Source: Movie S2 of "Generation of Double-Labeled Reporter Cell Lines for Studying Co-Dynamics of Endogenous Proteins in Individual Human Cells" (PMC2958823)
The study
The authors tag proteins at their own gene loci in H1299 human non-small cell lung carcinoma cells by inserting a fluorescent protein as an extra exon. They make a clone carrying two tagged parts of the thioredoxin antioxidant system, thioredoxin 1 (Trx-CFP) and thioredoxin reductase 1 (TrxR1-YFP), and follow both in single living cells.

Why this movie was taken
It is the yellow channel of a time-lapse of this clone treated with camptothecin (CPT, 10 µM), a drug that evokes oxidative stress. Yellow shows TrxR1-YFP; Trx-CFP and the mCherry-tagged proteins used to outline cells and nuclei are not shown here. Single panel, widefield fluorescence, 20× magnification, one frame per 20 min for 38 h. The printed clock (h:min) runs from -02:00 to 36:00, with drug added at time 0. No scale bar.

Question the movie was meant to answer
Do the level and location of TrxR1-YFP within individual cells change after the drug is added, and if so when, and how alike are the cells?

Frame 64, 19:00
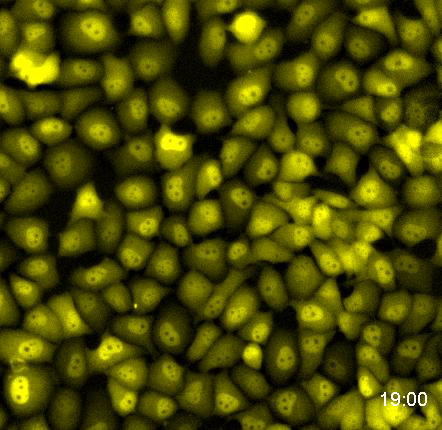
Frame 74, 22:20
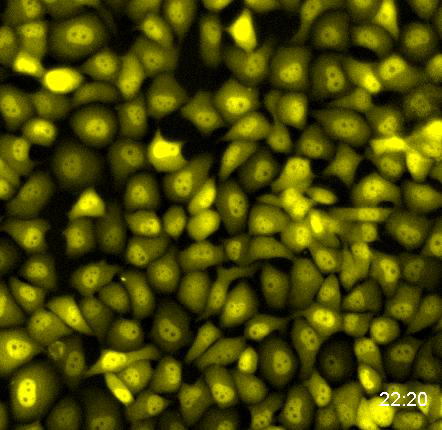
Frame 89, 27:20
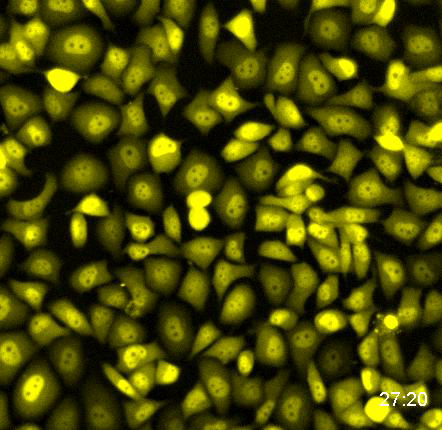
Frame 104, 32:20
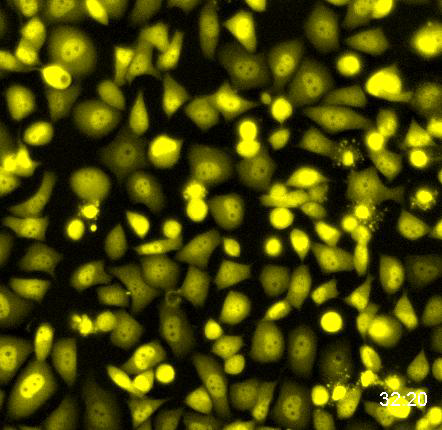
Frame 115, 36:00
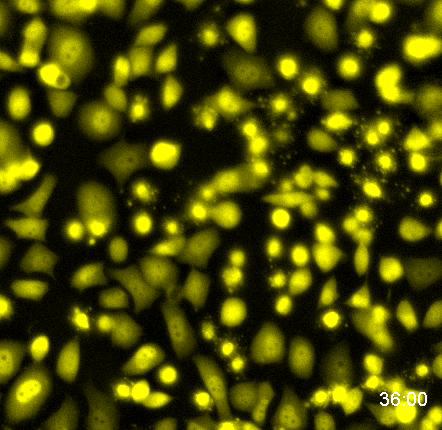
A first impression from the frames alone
A long smooth-sphere state precedes or replaces blebbing: could some be delayed mitotic entry?. One sphere appears by 29:20 and is still smooth and compact at 36:00, while other cells pass from spread to blebbing in under an hour or two. That suggests at least two routes in the late population. The spheres may be detached or pre-apoptotic. Cells escaping a G2 checkpoint after DNA damage can also round into aberrant mitosis, an alternative the notes do not test for these late cells. TrxR1 alone cannot distinguish them.

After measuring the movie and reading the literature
Measured late round cells are mostly not dividing
In one field of lung cancer cells given a DNA-damaging drug, one cell stays a smooth ball for seven hours with a shrunken compact nucleus, and 13 of 14 smooth late cells that could be measured gave no sign of entering division, while a single other cell did round like a dividing cell and split into several pieces.

Two things are untested and come first: no death marker and no chromatin marker was imaged. So 'apoptotic' and 'mitotic' below are inferences from shape and from where nuclear mCherry goes.

The first reader saw one late sphere stay smooth while other cells bleb quickly, and asked whether such spheres might be late mitotic entries. The picture is right. The named cell is flat until about 27:40, rounds between 28:20 and 29:20, and is still a smooth ball at 36:00, about seven hours later. A bigger neighbour stays smooth about four hours and then blebs. Of 18 hand-picked blebbed cells, 11 were flat 40 minutes earlier and 7 retracted or rounded first.

The red and phase movies of the same field allow a partial test, because mCherry leaves the nucleus when its envelope opens. In 5 of 5 early mitoses the red area jumps 1.3- to 2.1-fold within one or two frames. The named sphere does the opposite: red falls from 212 to 108 pixels while it brightens. Of 18 smooth late cells 14 could be measured. All 14 end with smaller red area, median ratio 0.66, and 13 show no jump; one (cell 13) has a passing rise to 380 pixels while touching a neighbour and stays ambiguous. Shrinkage argues against mitosis but could follow from rounding alone, so it does not prove apoptosis. Retraction toward death is likeliest; simple detachment remains open.

The idea is probably right for one cell not singled out. At (305,174) a cell rounds at 33:00, its red area rises from 202 to 326 pixels in one frame, red fills the disc until 34:40, and at 35:00 it breaks into three or four smooth bodies. Late mitosis with multipolar or failed cleavage fits best, at about 70%; fragmentation is the rival. A search of all frames found no second convincing case, but it demanded a bright halo, excluded the clock corner, and can miss mitoses.

Against the reading: single-frame ratios of red to cell area, at two thresholds, failed to separate mitotic from late cells. Only change within a cell does.

The source paper limits analysis to 25 h because dead cells accumulate; Figures 4 and S3, the ones viewed, stop there. Other figures were known by legend only. The nearest opened paper, PMC5713361, already describes slow round and fast apoptosis after camptothecin; PMC5341406 describes late failed mitosis in H1299 under another drug. This is one field, so a modest new case of known kinds, with one caution: late after camptothecin, rounding alone should not be scored as mitosis.

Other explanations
1. Delayed mitotic entry of the named sphere: needs red release; red shrank and brightened instead; about 5%.
2. Delayed mitotic entry as the general cause of late smooth spheres: 0 of 14 show a clear jump, 1 of 14 (cell 13) is ambiguous, 4 of 18 unmeasured. A per-frame search for bright, round, haloed cells found red area above 300 px in 73% at f1-7, 33% at f8-21, 0% at f61-100, 5% at f101-108 and 3% at f109-115; the late hits are one candidate plus two overlaps of a body on another cell. About 7%. Against the search: it found no haloed cell at all in f22-60, and early round cells often fell under 300 px, so it can miss mitoses.
3. Viable cells that simply detach or retract: fits smooth outline, long duration and smaller nuclear projection; against it, three rounded cells (B7, B10, B15) go on to bleb after about 3-4 h. About 25% for the named sphere.
4. Focus or saturation artefact: phase shows the same smooth bodies; under 2%.
5. For cell (305,174), apoptotic fragmentation or nuclear rupture instead of mitosis: bodies are large, smooth and phase-grey, unlike bright clusters beside them; no chromatin label; the red area after 35:00 merges with neighbours. About 30%.

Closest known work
Nearest: PMC5713361 (opened by passages), a review of 'round' and 'irregular' apoptosis after genotoxic drugs including camptothecin, in H460, HeLa, MCF7 and LLCPK-1alpha. Same: two morphological routes, a slow round form with detachment and a fast form. Differs: it assigns blebbing to the slow round form, while here 11 of 18 blebbed cells went straight from flat; no H1299 cells in the passages read.
PMC5341406 (opened by passages): same group, H1299. After an HSP90 inhibitor, cells that attempt mitosis at 12 h or later fail to divide and mostly die (82%); CPT killing showed no dependence on cell-cycle stage. Same: late mitosis-like rounding and death in these cells. Differs: drug, and mitosis scored primarily by rounding.
PMC3154265 and PMC1479380 (abstracts in search only): mitotic death after G2 arrest or checkpoint escape in p53-defective cells with other triggers.
The group's earlier CPT dynamic-proteomics paper (ref 10) was not found in the search and not read.
What is left as new: only the per-cell mCherry test in this field, separating non-mitotic round cells from one probable late mitosis.

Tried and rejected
Red-to-yellow area ratio and edge-to-core red ratio within rounded cells did not separate mitotic discs from late spheres (0.65-1.08 against about 0.6-1.4), as yellow saturates and small cells blur; this counts against reading nuclear retention from one frame. It was replaced by within-cell change in red area, which finds the early mitoses. The red-to-cell ratio at a lower threshold also overlapped: 0.41-0.77 mitotic, 0.44-0.64 named sphere. The centre offset overlapped too. The long-lived bright cell at lower right was checked as an arrested mitosis; it re-flattens and the clock overlays it. Late large-red hits at (386,83) and (377,336) are overlaps. Spheres 10, 11, 15 and 17 were dropped from nuclear measurement for merged neighbours or the clock. Sphere 5 reads 248 px at f115, when a blebbing neighbour touches it. Searches in checks gave mostly unrelated papers.

